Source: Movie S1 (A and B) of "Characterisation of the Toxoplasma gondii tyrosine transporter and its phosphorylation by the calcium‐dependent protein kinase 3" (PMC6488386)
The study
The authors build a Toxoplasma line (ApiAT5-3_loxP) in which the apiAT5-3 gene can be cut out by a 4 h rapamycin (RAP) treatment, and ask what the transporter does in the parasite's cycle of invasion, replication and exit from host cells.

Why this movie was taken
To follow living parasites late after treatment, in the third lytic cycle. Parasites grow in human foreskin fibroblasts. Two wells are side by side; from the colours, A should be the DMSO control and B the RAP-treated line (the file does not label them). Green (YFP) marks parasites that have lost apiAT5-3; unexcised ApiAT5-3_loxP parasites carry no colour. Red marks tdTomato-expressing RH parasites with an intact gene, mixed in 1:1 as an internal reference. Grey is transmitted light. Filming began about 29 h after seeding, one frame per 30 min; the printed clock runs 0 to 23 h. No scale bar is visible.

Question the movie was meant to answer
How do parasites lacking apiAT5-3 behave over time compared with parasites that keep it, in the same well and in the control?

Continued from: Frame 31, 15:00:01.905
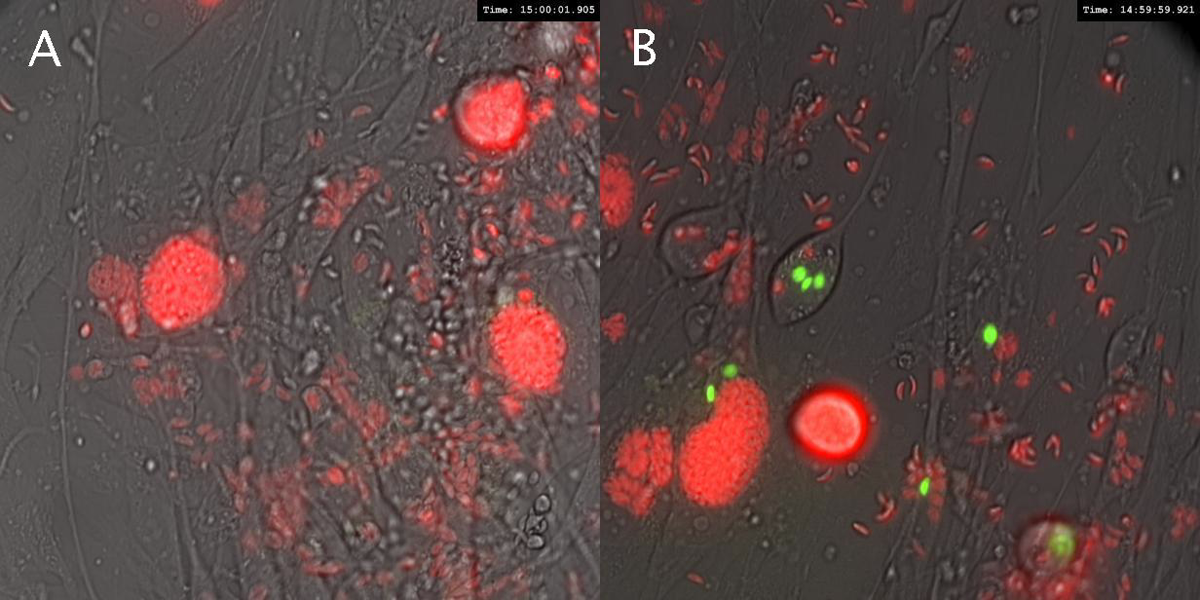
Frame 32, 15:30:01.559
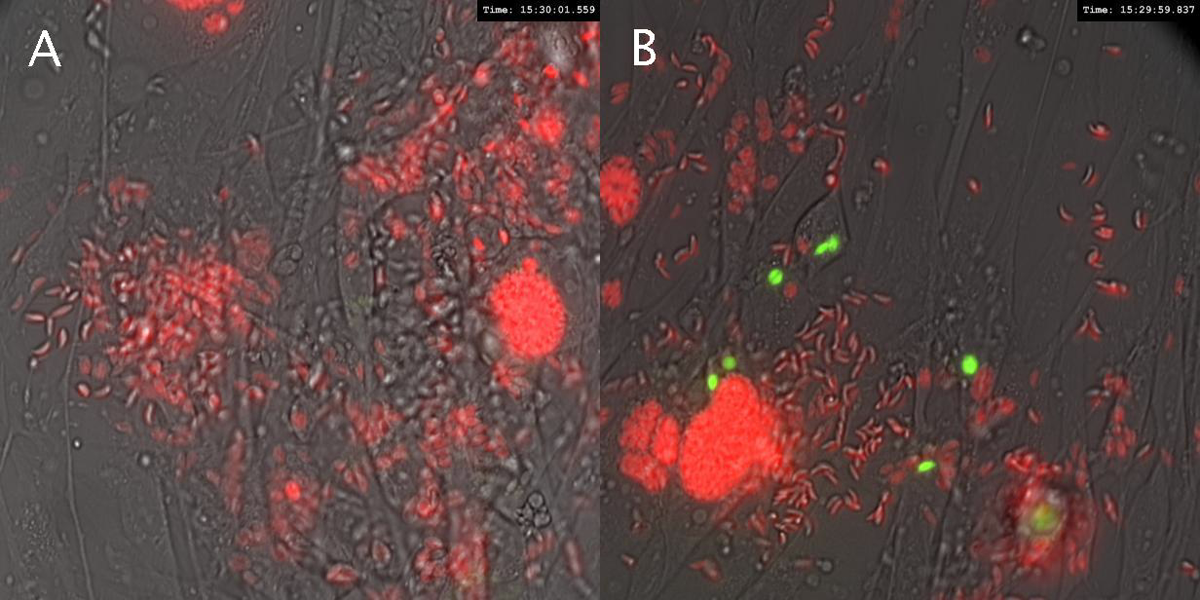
Parasites that keep apiAT5-3 burst out of their hosts in both wells, while those lacking it remain few. In the RAP well, the rounded tdTomato-filled host is gone, replaced by a broad field of separate crescents. That repeats the sequence of host rounding followed by release, though active egress and host lysis still look alike. The adjoining rosette largely persists, but its side facing the release is ragged, from early break-up or escaped parasites lying against it.

In the control, the rounded host also releases its parasites. Another large rosette scatters without having visibly rounded, so rounding is not a required prelude.

The YFP trio's host now looks split. A smaller, still sharply outlined cell body holds two YFP parasites and one tdTomato body, while the cleft member and the other tdTomato body lie outside it in a flatter, granular area. The fibroblast may have rounded for mitosis and divided, sharing its parasites between the daughters; uneven respreading of one cell, or overlapping cells, is the alternative. Either way the three did not share one vacuole. The cleft is unchanged, and the lower two YFP bodies also show no growth.

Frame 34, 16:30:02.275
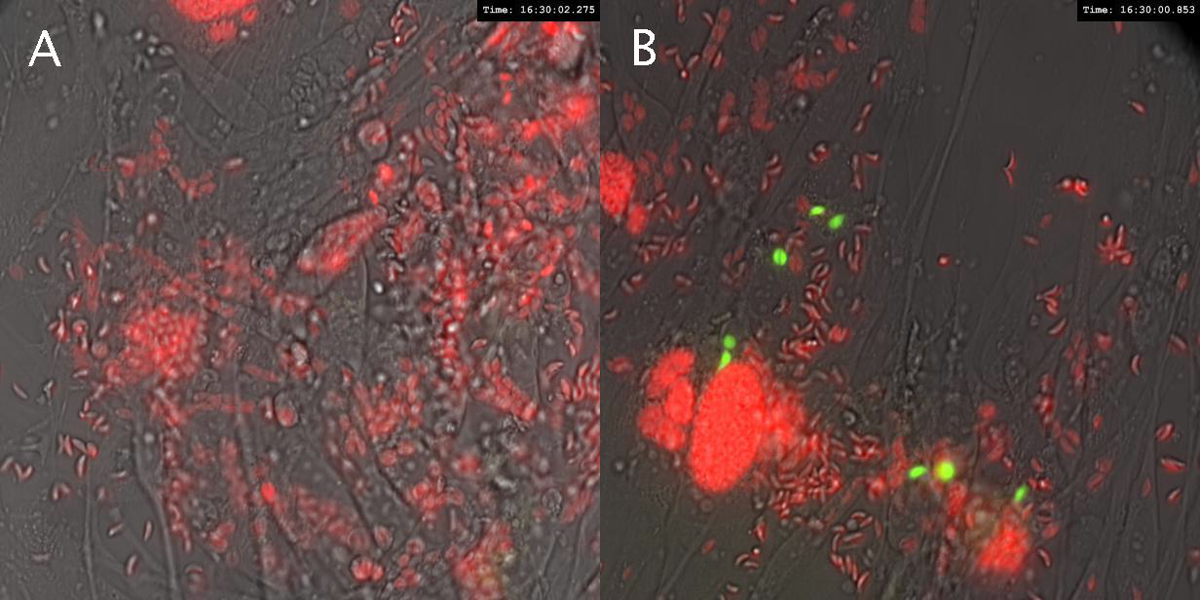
Parasites that keep apiAT5-3 continue to exit and disperse. In the control, the last large tdTomato rosette within the crowded area breaks up between 15.5 and 16 h, without visible rounding at this sampling. Crescents from the other burst rosette spread outward while a core clump of plumper parasites remains, so exit empties vacuoles unevenly, or some parasites have entered the host cells beneath.

The parasites lacking apiAT5-3 gain no visible members. Two of the trio move apart as distinct single bodies, and the cleft member keeps its two halves after another hour, with a small tdTomato body close beside it. The lower two draw together, one stretched against the tdTomato vacuole, probably squeezed by it. That vacuole keeps a smooth edge, so the ragged side noted at 15.5 h is more likely neighbouring or escaped parasites than its own break-up.

The blurred YFP signal in the rounded host gives way to one sharp, slender body by 16 h, consistent with host respreading or rupture; its former partner is not distinguishable. The newer YFP body travels several body lengths to another, together with its tdTomato rosette and so probably carried by their host; the two YFP bodies meet by encounter, not division.

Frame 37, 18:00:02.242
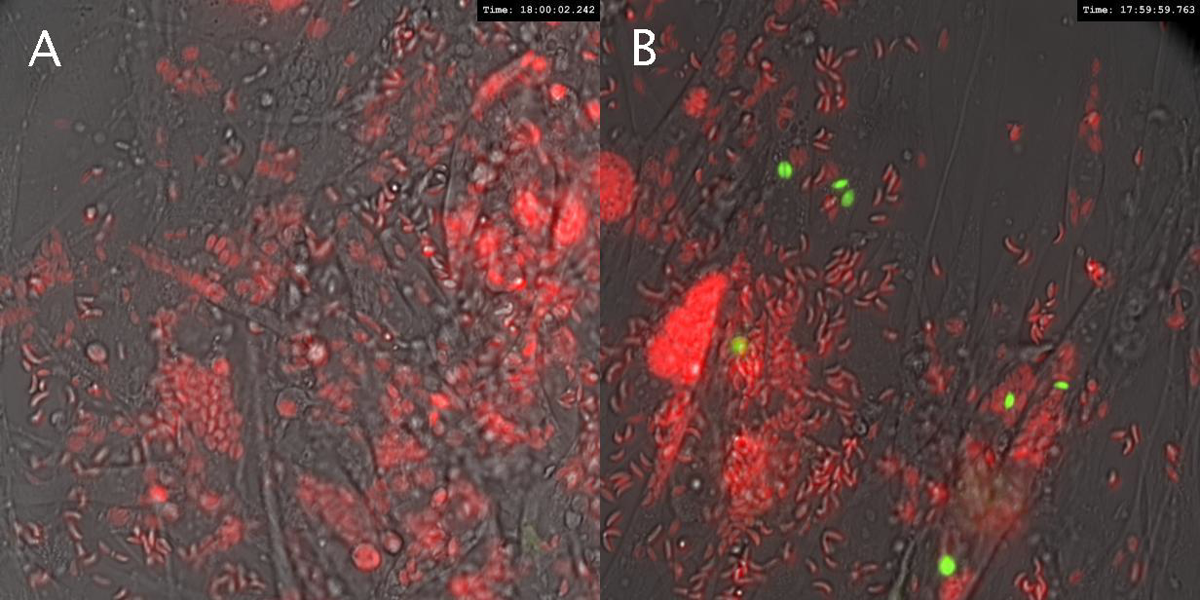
The large tdTomato vacuole in the RAP well finally empties. It keeps its smooth outline through 17.5 h, then by 18 h is a loose remnant amid many separate crescents. This supports reading its earlier ragged side as neighbouring or escaped parasites. The host next to it draws three tdTomato lobes, probably separate vacuoles, into one dense mass, perhaps contracting ahead of its own release.

The two YFP parasites pressed against the burst vacuole fare differently from before: only one is visible at 18 h, rounded and dimmer, and it may be damaged, dislodged or out of focus. Its partner may be hidden, displaced or lost, so this is not evidence of active egress by parasites lacking apiAT5-3. The former trio persists without multiplying. Its cleft member keeps two halves, while the tdTomato body beside it, apparently single at 15.5 h, now looks like a pair with a cleft of its own, so the reference parasite probably divides where the YFP one does not. The three YFP bodies near the older egress site also stay three as nearby hosts respread.

In the control, a contracted fibroblast packed with tdTomato parasites at 16.5 h is gone by 17 h, having either spread out again or ruptured; it was not there at 16 h, so it is probably a reinvaded host. Plumper tdTomato groups among the crescents may also be reinvaders dividing.

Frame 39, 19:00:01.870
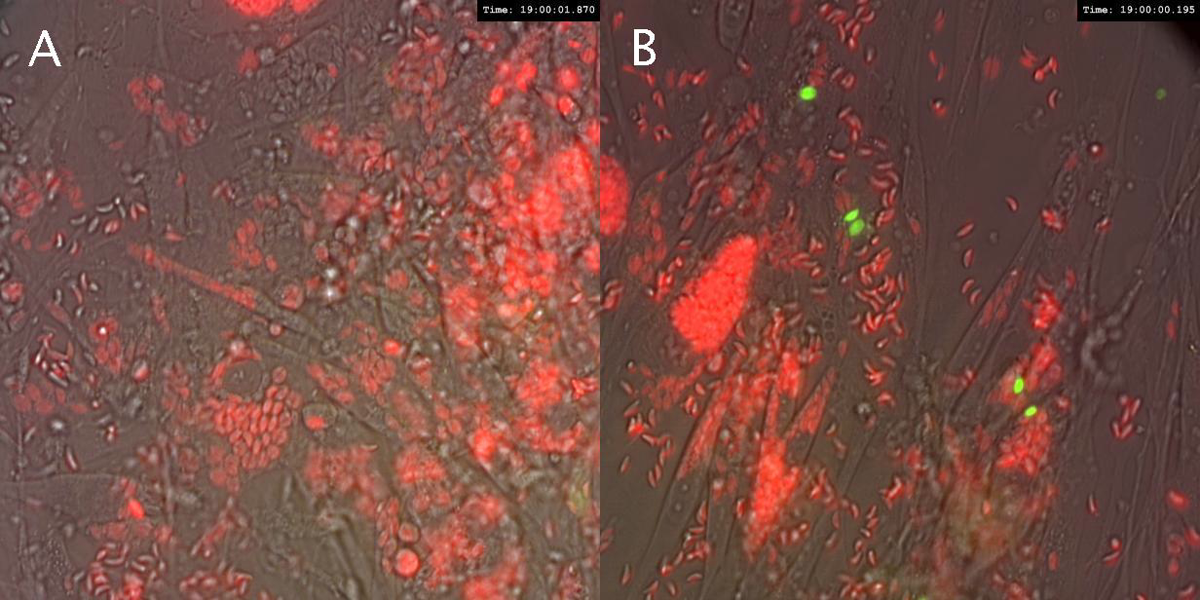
Parasites that keep apiAT5-3 are probably already re-entering hosts after the latest egress. In the RAP well, the loose remnant and many nearby crescents give way by 19 h to slender, spindle-shaped fibroblasts packed with tdTomato parasites. No such packed hosts lay there at 17.5 h, just before the release, and invasion is known to take under a minute, so mass reinvasion fits best. The dense three-lobed tdTomato mass stays contained, so its contraction has not yet led to release.

The parasites lacking apiAT5-3 show no multiplication. The dim, rounded survivor beside the burst vacuole is no longer visible by 18.5 h; death, detachment or loss of focus could explain this. The cleft member travels several body lengths from its former companions, still compact, and its tdTomato neighbour goes with it, so one host probably carries both. Two YFP bodies near the older egress site draw closer, while the third drifts out of the field, and a faint new one appears elsewhere, so changing counts reflect movement as well as survival.

In the control, the clump left at the rosette that burst by 15.5 h has become a sheet of plump, clearly outlined tdTomato parasites pressed around a host nucleus. They are therefore probably inside a fibroblast, which suggests re-entry soon after release, though some may never have left.

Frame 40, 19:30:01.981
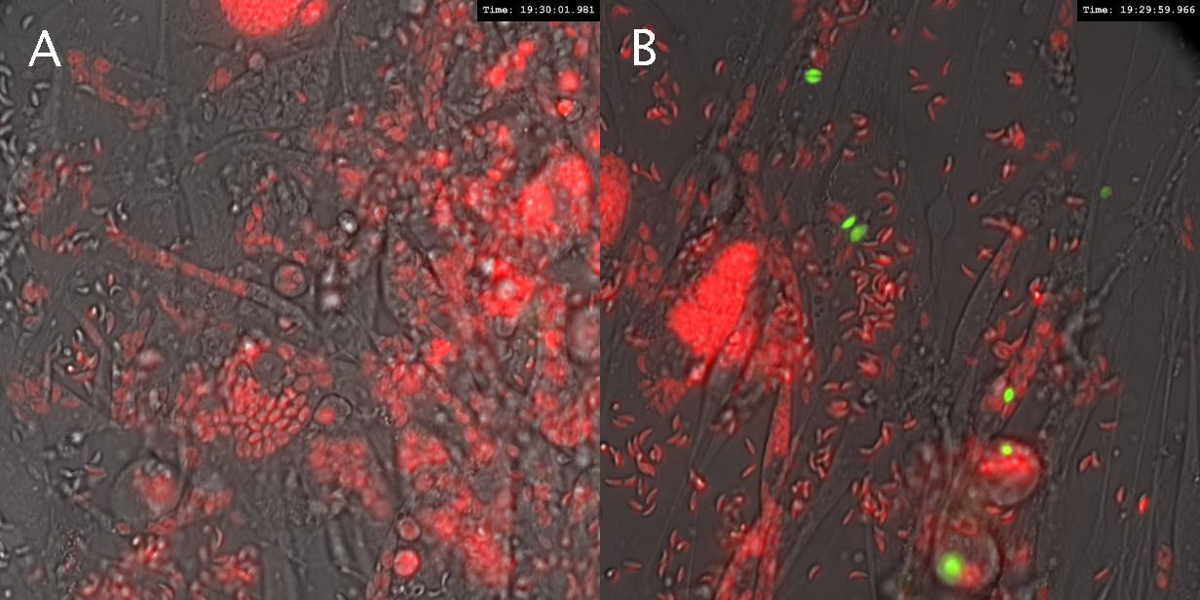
Fibroblasts carrying parasites round up again in the RAP well, as earlier hosts did before releasing theirs. One draws its tdTomato parasites into a sphere with a YFP parasite at its edge, while that parasite's close neighbour stays outside, so the two probably occupy different hosts. An adjacent rounded host now shows a large, blurred YFP body beside tdTomato parasites, where there was only a faint haze at 19 h. Its apparent size probably reflects defocus in a thick cell rather than growth, and it is probably the third body I noted as drifting out of the field, still with its tdTomato companion.

The parasites lacking apiAT5-3 still form no rosettes. The cleft member keeps two clear halves, and the faint, rounded body shifts several body lengths, probably carried or drifting.

The spindle-shaped tdTomato hosts pull back, one still holding parasites in file, while more separate crescents lie nearby. The parasites move with the retracting cells, which fits their being inside, so over-infected hosts may be losing their grip. The dense tdTomato mass stays contained, as do the plump parasites around the host nucleus in the control.

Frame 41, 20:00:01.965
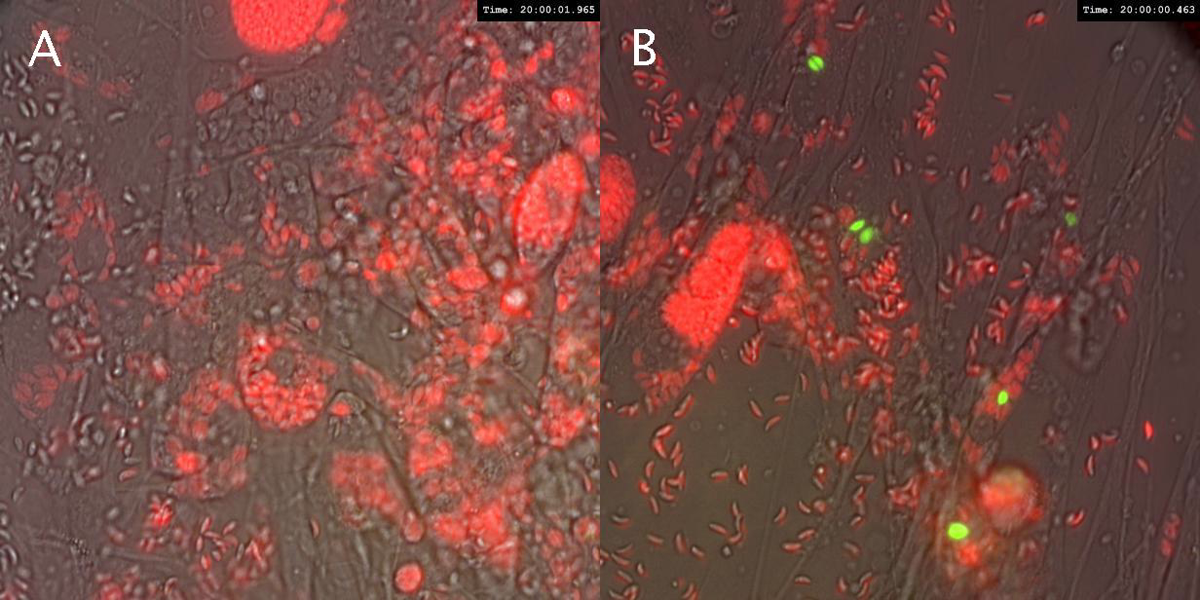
Infected fibroblasts in the RAP well lose their hold on the substrate. The spindle-shaped hosts packed with tdTomato parasites no longer reach across the area below the dense mass. In their place lie bare ground and scattered, separate crescents, while tdTomato-filled material is drawn up beside the mass. Retraction and rupture probably both contribute, and half-hour sampling cannot order them. Mass reinvasion, if that is what filled these hosts, may leave them too damaged to stay spread. The dense mass itself stays contained.

The parasites lacking apiAT5-3 still form no rosettes. The large blurred YFP body sharpens into a compact oval as its host respreads, supporting defocus rather than growth; a tdTomato cluster still lies against it. The parasite at the sphere's edge leaves only diffuse signal as its host blurs, so it is probably out of focus rather than lost. The cleft member keeps its two halves.

In the control, the fibroblast with plump tdTomato parasites around its nucleus draws in to a smooth, rounded outline, so the host contracts without emptying. By 20 h a crowd of uncoloured crescents has also spread in at the field's edge, probably from unexcised ApiAT5-3_loxP parasites released just outside.

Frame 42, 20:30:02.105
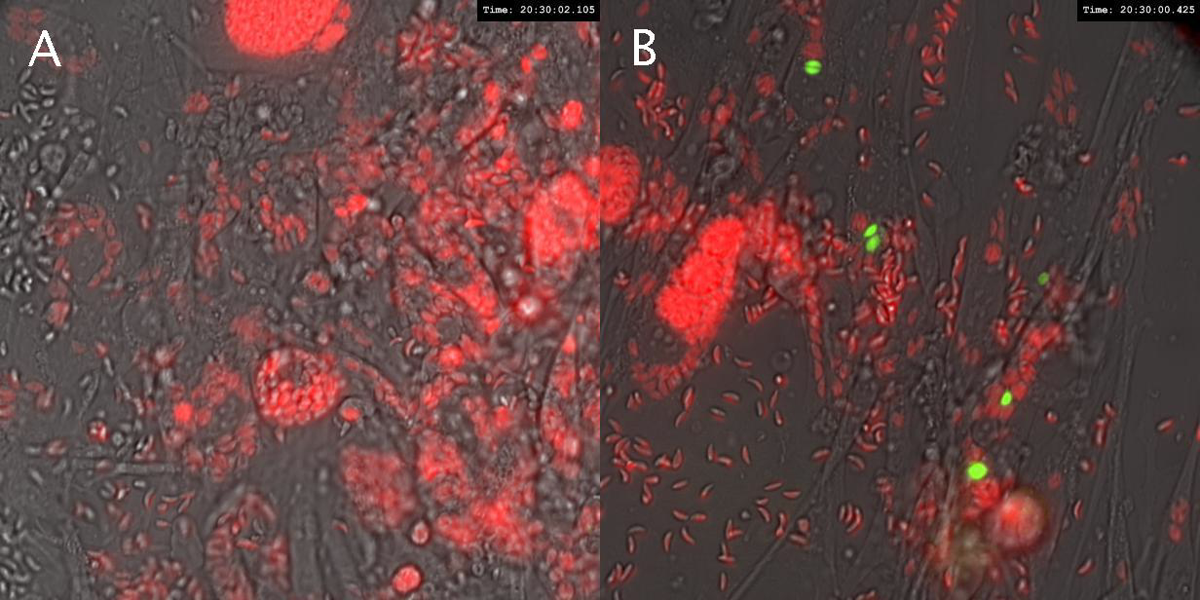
Infected fibroblasts in the RAP well keep pulling in and stretching out without freeing many parasites. Beside the dense tdTomato mass, which stays contained with its three lobes distinct, the blurred material drawn up at 20 h now extends as a narrow process packed with parasites in file along the bare ground. At least part of this host therefore probably survived and can respread. Released crescents remain scattered nearby.

The parasites lacking apiAT5-3 again gain no members. The compact oval moves past the host that is still rounded, staying one body against its tdTomato partner, which is now a rosette; the two have travelled side by side since about 8.5 h, so they probably share a fibroblast. The cleft member turns but keeps two halves, with a larger tdTomato group beside it. The close pair rotates together beside tdTomato parasites, probably moved by the host. The faint body drifts again.

In the control, the contracted host keeps a smooth edge around its plump parasites, so none are visibly leaving. A large oval vacuole loses its sharp outline and becomes lobed, perhaps from host reshaping or the start of break-up. Plump uncoloured parasites sit in packed groups too, so the unexcised line is probably growing again inside hosts.

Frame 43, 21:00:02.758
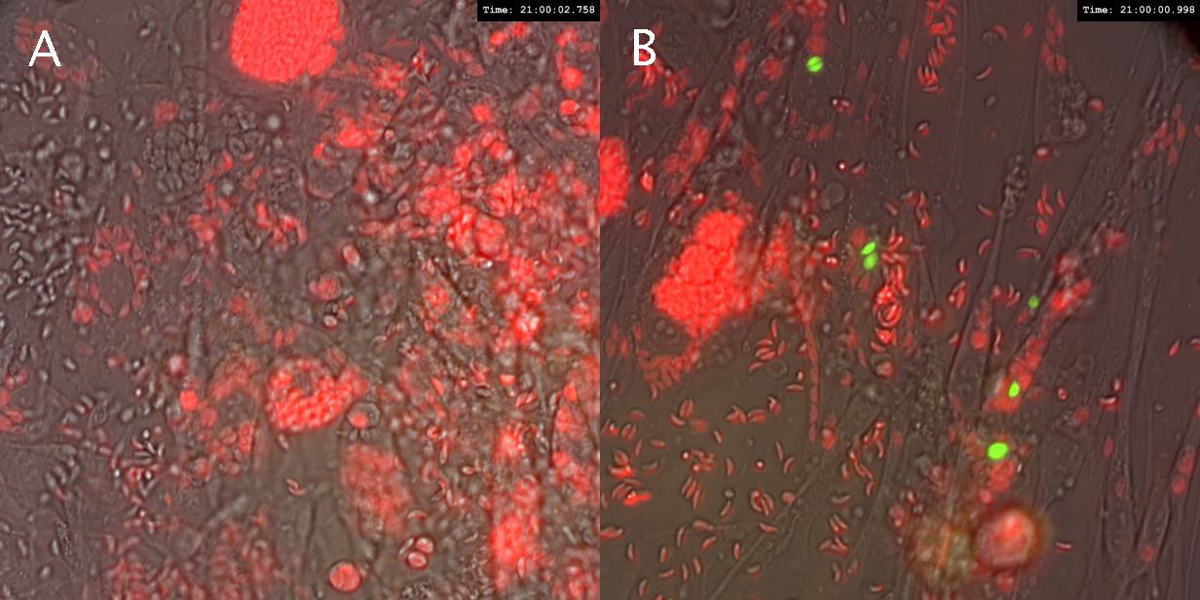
Another vacuole of parasites that keep apiAT5-3 probably breaks up in the control. The large oval tdTomato vacuole that had become lobed at 20.5 h is no longer recognisable, and several separate clumps of parasites occupy and surround its place. This favours break-up over simple host reshaping, although the crowded, overlapping hosts make it hard to trace which clumps came from it. The contracted host with plump parasites around its nucleus flattens and loses its even outline but keeps its parasites together, so it has probably relaxed again.

In the RAP well, the dense tdTomato mass loses its distinct lobes and becomes coarsely granular, with individual parasites showing at a ragged edge. Its vacuoles may be loosening before egress, but it remains packed, and a focus shift could contribute. The process beside it thins yet still holds parasites.

The YFP parasites lacking apiAT5-3 form no rosettes. The cleft member remains two halves and the close pair stays two. The compact oval moves on with its tdTomato rosette without dividing, leaving the rounded neighbour behind, so host conditions that allow one parasite to multiply do not rescue the other.

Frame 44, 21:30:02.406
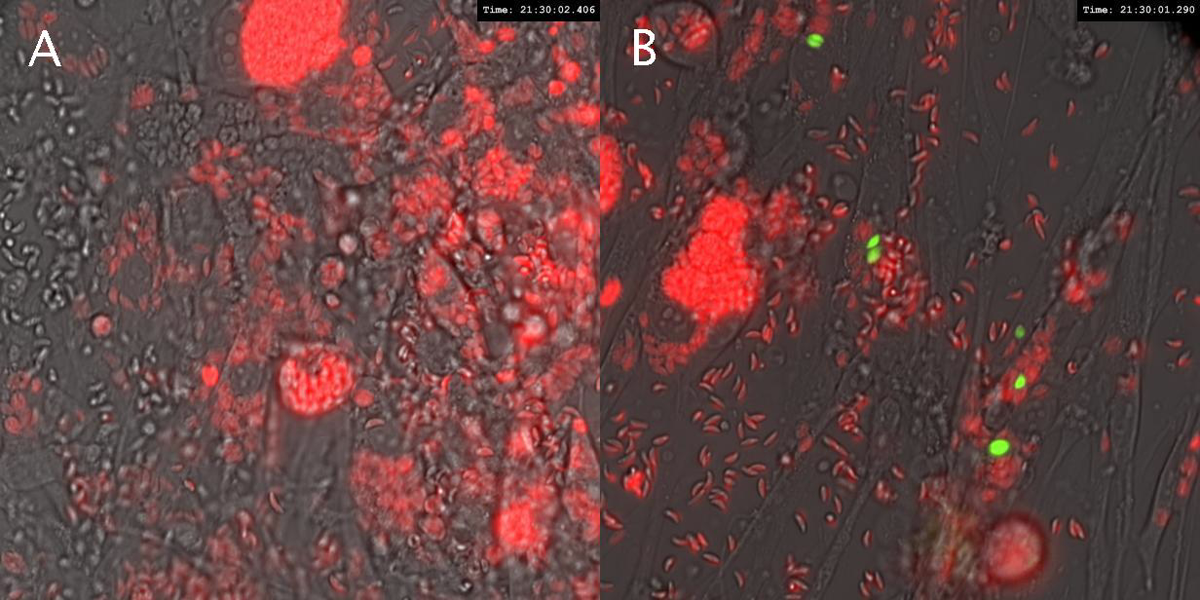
Infected fibroblasts in the RAP well keep contracting, but the largest tdTomato mass stays contained. Its lobes and firmer edge return, so the loosening I suggested at 21 h was probably reshaping or a focus shift. Just below it, dimmer tdTomato parasites still curve around a clear oval with round inclusions, probably a host nucleus, which suggests that at least one infected cell there remains intact. The parasite-filled process beside the mass is no longer extended, and stretched hosts nearby draw their parasites into compact clusters, although some crescents may also have been released.

The YFP parasites lacking apiAT5-3 gain no members. The close pair stays two despite the tdTomato group beside it bunching up, and the compact oval remains single against its tdTomato rosette. The cleft member turns and still shows its two halves, more than 21 h after the cleft was first visible.

In the control, the flattened host with plump parasites rounds up again into a sharply bounded sphere with its parasites inside. This repeated rounding and relaxation shows that rounding alone does not commit a host to imminent release.

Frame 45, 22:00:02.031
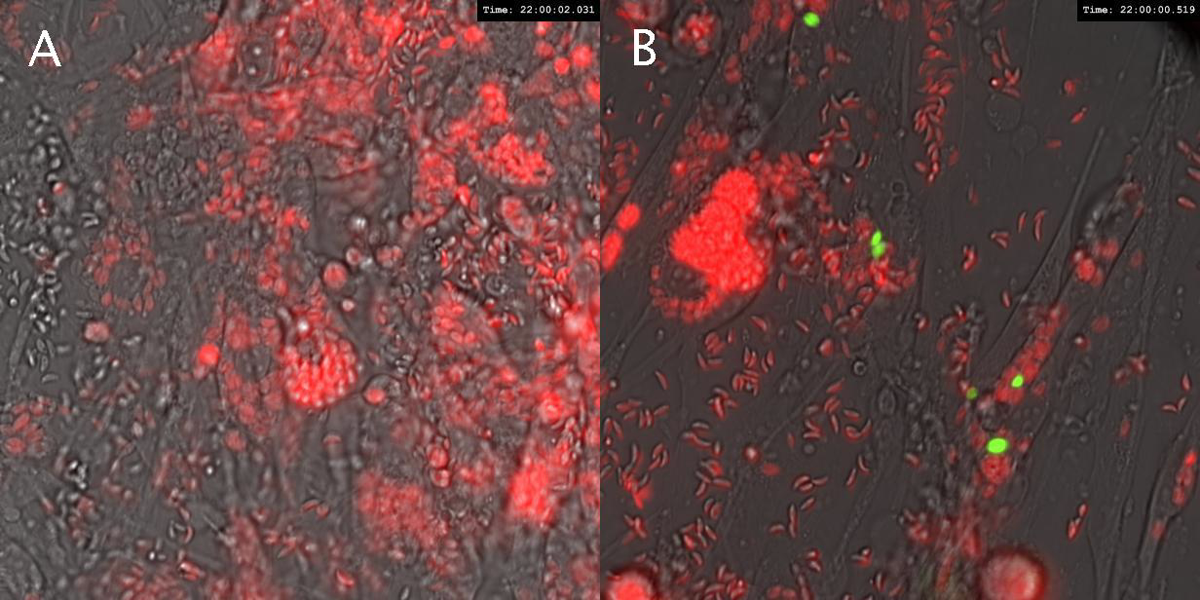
Another large vacuole of parasites that keep apiAT5-3 empties in the control. The compact, sharply bounded tdTomato mass at the edge of the field is gone within 30 min, and a broad, partly blurred spread of tdTomato parasites lies in and below its place. Egress or host rupture fits this speed better than growth or migration. Some distance away, the rounded host loses its smooth rim, exposing plump, individually outlined parasites that stay together. It has relaxed again or begun to rupture, but they have not yet dispersed.

In the RAP well, the largest tdTomato mass remains contained, with parasites still curving around the probable host nucleus. A neighbouring host stretches its parasites back into a file, so at least some contraction remains reversible.

The YFP parasites lacking apiAT5-3 still form no rosettes. The close pair remains two and the compact oval one, and the cleft member, now at the edge of the field, shows its cleft no longer, probably because it has turned or left focus. The faint body shifts several body lengths, probably carried or drifting. Diffuse YFP beside the rounded tdTomato host is no longer evident as that host moves; lost focus or displacement is as plausible as death.

